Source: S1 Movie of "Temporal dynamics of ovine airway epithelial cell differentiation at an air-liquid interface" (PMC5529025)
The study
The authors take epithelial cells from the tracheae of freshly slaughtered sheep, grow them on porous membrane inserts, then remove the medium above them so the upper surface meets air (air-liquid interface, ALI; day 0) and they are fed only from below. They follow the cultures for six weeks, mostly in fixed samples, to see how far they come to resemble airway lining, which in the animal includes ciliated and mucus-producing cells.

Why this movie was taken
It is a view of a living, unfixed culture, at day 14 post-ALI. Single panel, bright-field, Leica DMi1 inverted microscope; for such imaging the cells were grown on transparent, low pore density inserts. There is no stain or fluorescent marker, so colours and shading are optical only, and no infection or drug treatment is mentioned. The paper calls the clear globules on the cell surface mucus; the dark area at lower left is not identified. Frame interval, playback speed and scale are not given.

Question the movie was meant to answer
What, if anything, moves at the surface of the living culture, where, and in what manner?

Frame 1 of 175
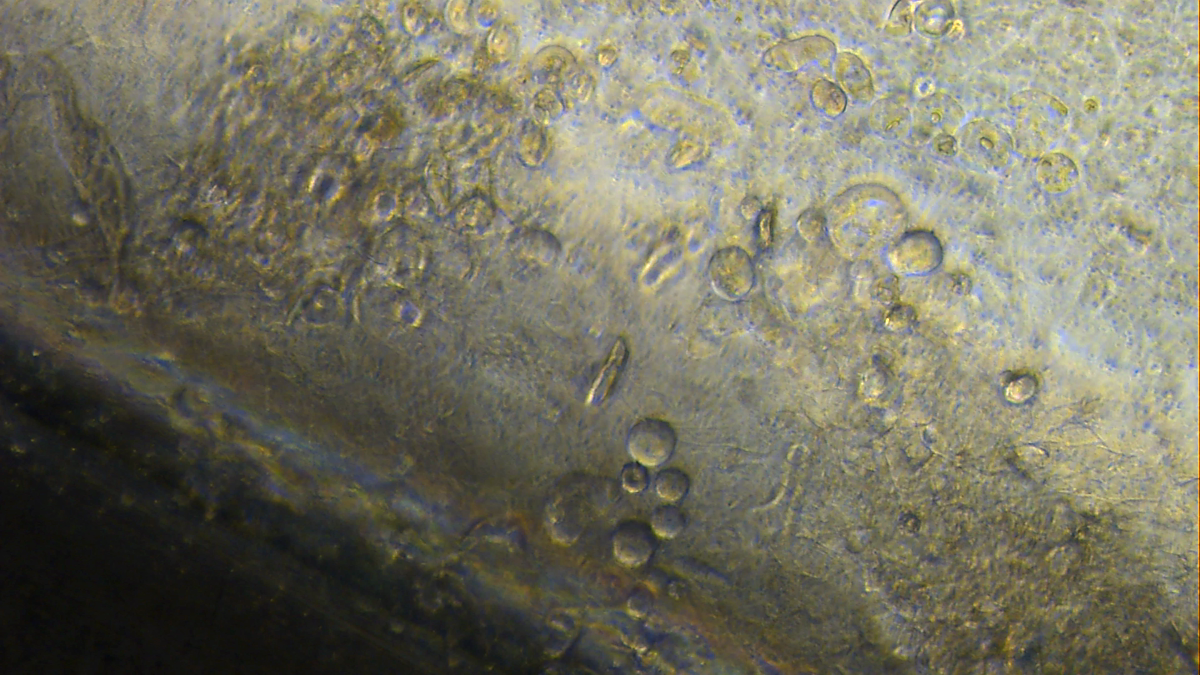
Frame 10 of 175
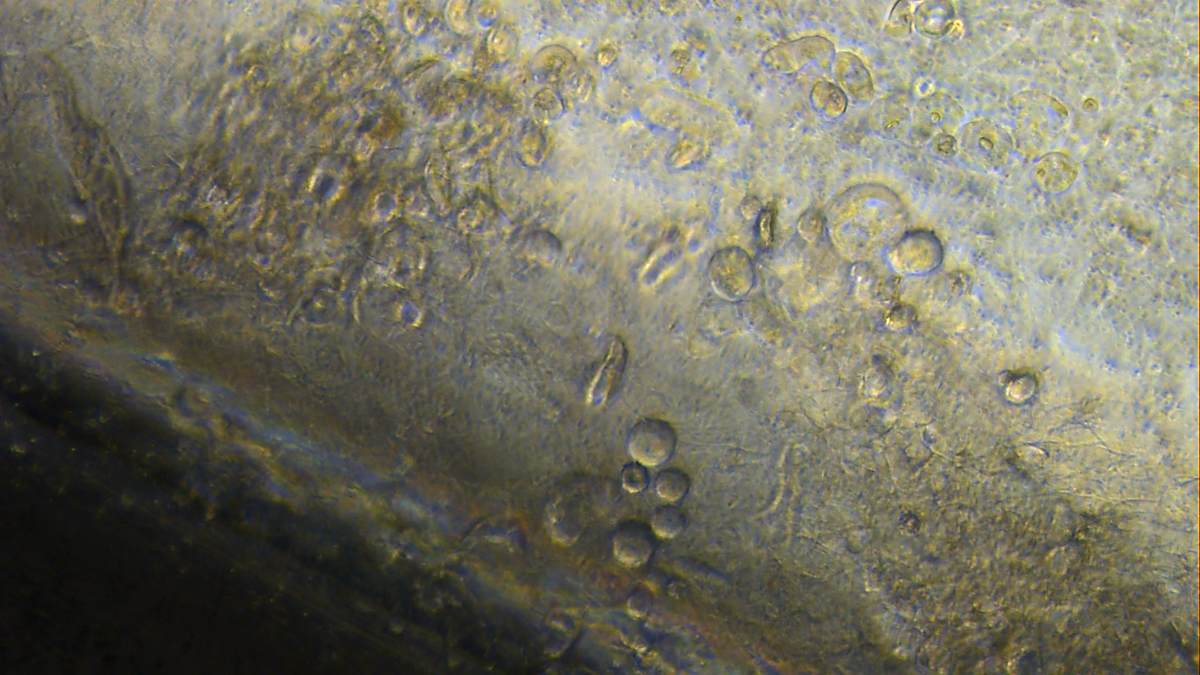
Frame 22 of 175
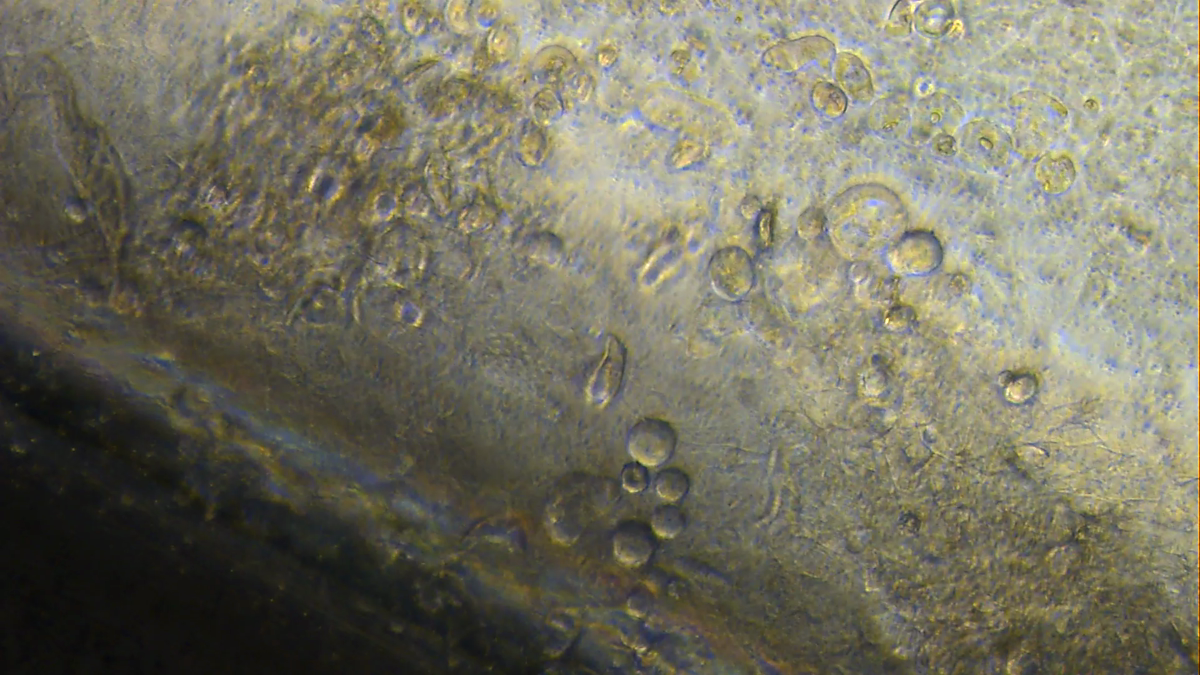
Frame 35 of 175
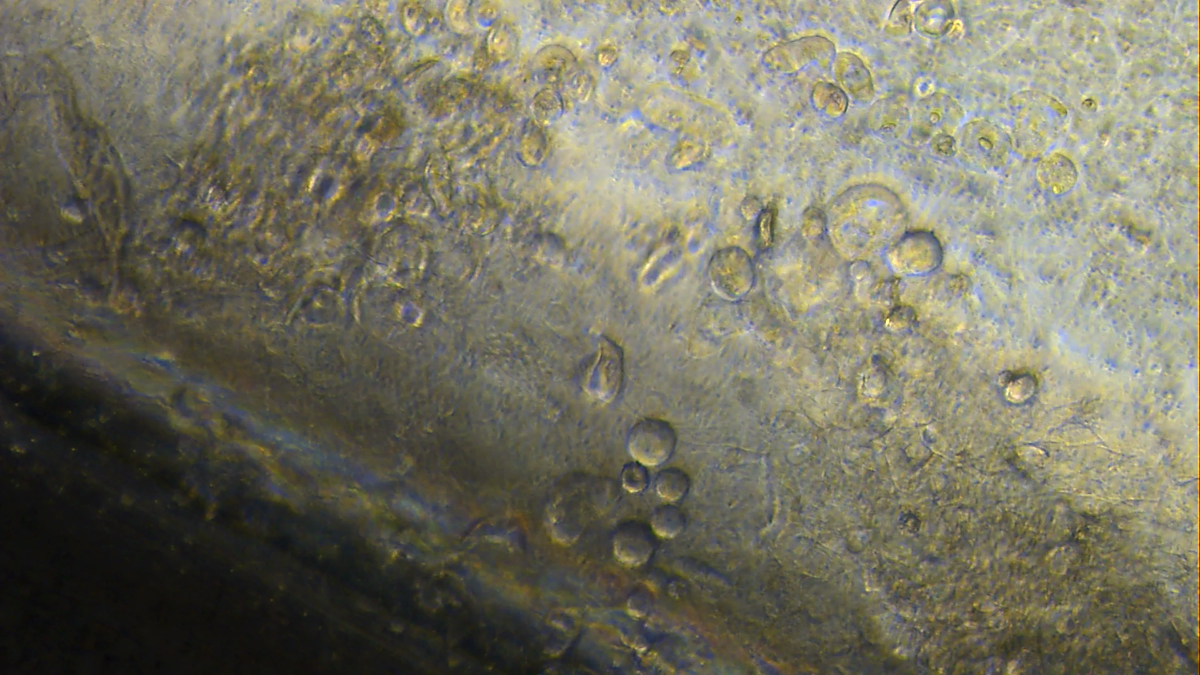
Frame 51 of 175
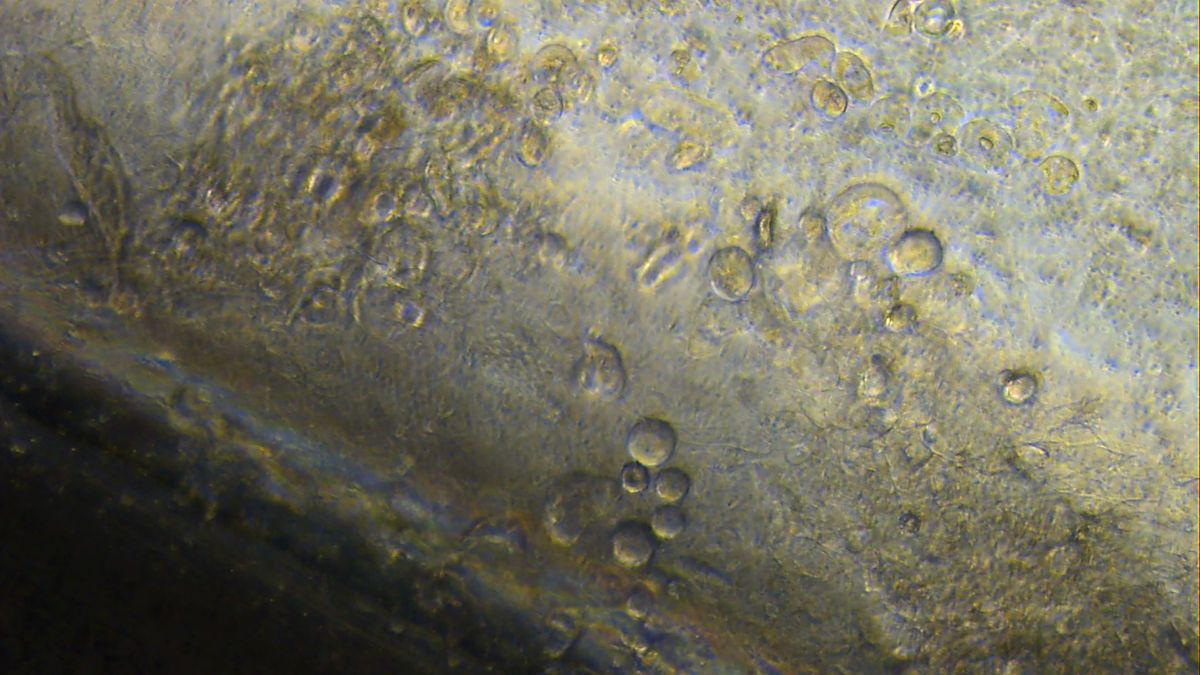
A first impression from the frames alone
A mosaic of rhythmically flickering patches beside silent sheet at day 14. According to the frame-by-frame notes, texture flickers with a period of about 2 to 2.5 frames that differs between patches, while the smooth sheet does not flicker. This fits separately beating groups of ciliated cells that have not synchronised, as expected of early ciliation, and the granular relief may mark where ciliated cells gather. The rhythm lies close to the sampling limit, so patch differences could be aliases of small differences in a faster beat. These contact sheets are too sparse to confirm it again. Video compression can also produce texture-dependent alternation near two frames, though differing periods argue against that.

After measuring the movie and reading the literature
Patches of airway culture rock out of step
In one movie of a living sheep airway culture, three sizeable patches of the surface and a few small spots jiggle rhythmically by a fraction of a pixel, each patch moving together within itself but out of step with the others, probably because separate groups of beating cilia shake whatever is coupled to them.

What could not be tested comes first. There is one movie, no stain, inhibitor, fixed control or frame rate, so cilia as the cause and mucus as the coupling are inferences. The smooth sheet's silence cannot be used: rhythmic tiles rise with texture, from 8 to 94 of 280 between the plainest and most textured fifths, and the sheet is plain. Granularity alone does not predict rhythm either: the equally textured lower-right area has a line in only 6 of 84 tiles, the folded strand in 4 of 44.

With that said, the flicker is real. Of 1400 tiles, 224 carry a narrow line, against a mean of 21 and maximum of 39 in 40 shuffles, and 160 of 197 neighbouring pairs share a frequency where chance gives 34. They form three large domains of 36, 33 and 30 tiles: A at the top of the left granular area, D among the larger globules, and B lower in the granular area. The lines are off the codec's 15-frame rhythm and survive its removal. The contrasty tight cluster stays still, 0 of 28 tiles and under 0.01 pixel, although an injected 0.3-pixel wobble is recovered.

The patches move separately. Within domains 1002 of 1096 tile pairs move together; between A and the other two only 13 of 1357 do. B and D are less clean, 98 of 868 against 5% by chance. Without using frequency, correlation fades by 150-250 pixels. Difference in rhythm is a weaker claim than being out of step: A and D differ in three of three thirds of the movie, A and B clearly in one.

The manner is mixed. In six of ten rhythmic regions, in both halves, a rigid shift of the existing image explains half or more of the rhythm (0.51-0.90); in four it does not (0.05-0.36). In two of the six the shift is not special to that rhythm. So much flicker is relief or globules being rocked, and textured relief need not be where ciliated cells gather.

Separately beating ciliary groups remain the best explanation. The paper's fixed cultures have cilia in patches at days 12-18, and its text says this movie shows beating cilia moving globules, without frequency or synchrony in the passages read. Hertz is unknown and each line may be an alias.

Human cultures are already known for patchy cilia, variable coordination and mucus as an elastic raft (PMC6467870). What remains is a sheep instance with partly rigid rocking, in one field. High-speed imaging before and after mucus removal, then tubulin staining, would test it.

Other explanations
1) Compression: present (15-frame keyframes), but lines are off its harmonics, survive its removal and are spatially organised (160 of 197 neighbours). <3% for the lines; it may hide motion in the sheet. 2) Stage vibration, lamp flicker or frame-timing jitter: would affect all objects alike; cluster still, C and G steady while B wanders. <3%. 3) Texture-dependent detection making a false mosaic: real bias (8 to 94 of 280 across quintiles); it can explain the silent sheet, but not the still cluster, the quiet lower-right texture or the incoherence of A and B. 4) One faster beat with small local differences, aliased: not excluded; size and sign of differences stay unknown. 5) One rhythm drifting over time: against it, A and D differ in 3 of 3 thirds and G stays at 0.29-0.31; for A versus B only 1 of 3 thirds differs, so there the safe claim is incoherence, not different frequency. 6) Cilia seen directly: possible in C and TR (rigid fit up to 0.12) and the lower-right area; untested. 7) Motile microbes: about 3%, untested; narrow lines coherent over about 100 px argue against.

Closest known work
Nearest: PMC6467870 (opened, passages): human ALI cultures, ciliated cells typically in patches, coordination highly variable, coordination length measured by multi-DDM, mucus proposed as an elastic gel raft that helps cilia synchronise. Same: patches, finite coherence length, raft idea. Left as new: sheep, day 14, and direct measurement of near-rigid sub-pixel rocking in 6 of 10 regions; uncalibrated, one movie. PMC5799192 (opened, passages): human bronchial cultures, cilia beating at their own frequency, direction and phase, frequency map, mucus turning as a rigid body; steady rotation, not rocking. PMC10394421 (opened, passages): pixel frequency and movement maps separating small ciliated patches, about 80 fps uncompressed advised; a method. PMC5843276 (opened): same ovine system; search for beat/movie/frequency returned only an introductory sentence. The source paper (opened) cites its ref 39 for beating cilia in ovine ALI culture (not opened).

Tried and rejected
Compression lines; vibration or illumination; chance peaks (40 shuffles); a single drifting rhythm; metachronal wave: no claim, since at 0.4975 two-phase order is forced by sampling. Withdrawn from my first draft: the sheet as a true silent control; A and B having different rhythms throughout; near-rigid motion as the general manner (now 6 of 10 regions); a wrong tile total (1344, correct 1400); and 'above null inside, not between' resting on a few chosen pairs, one of which (D2b-E) was slightly above null. A check returned nothing and was rerun as a check.

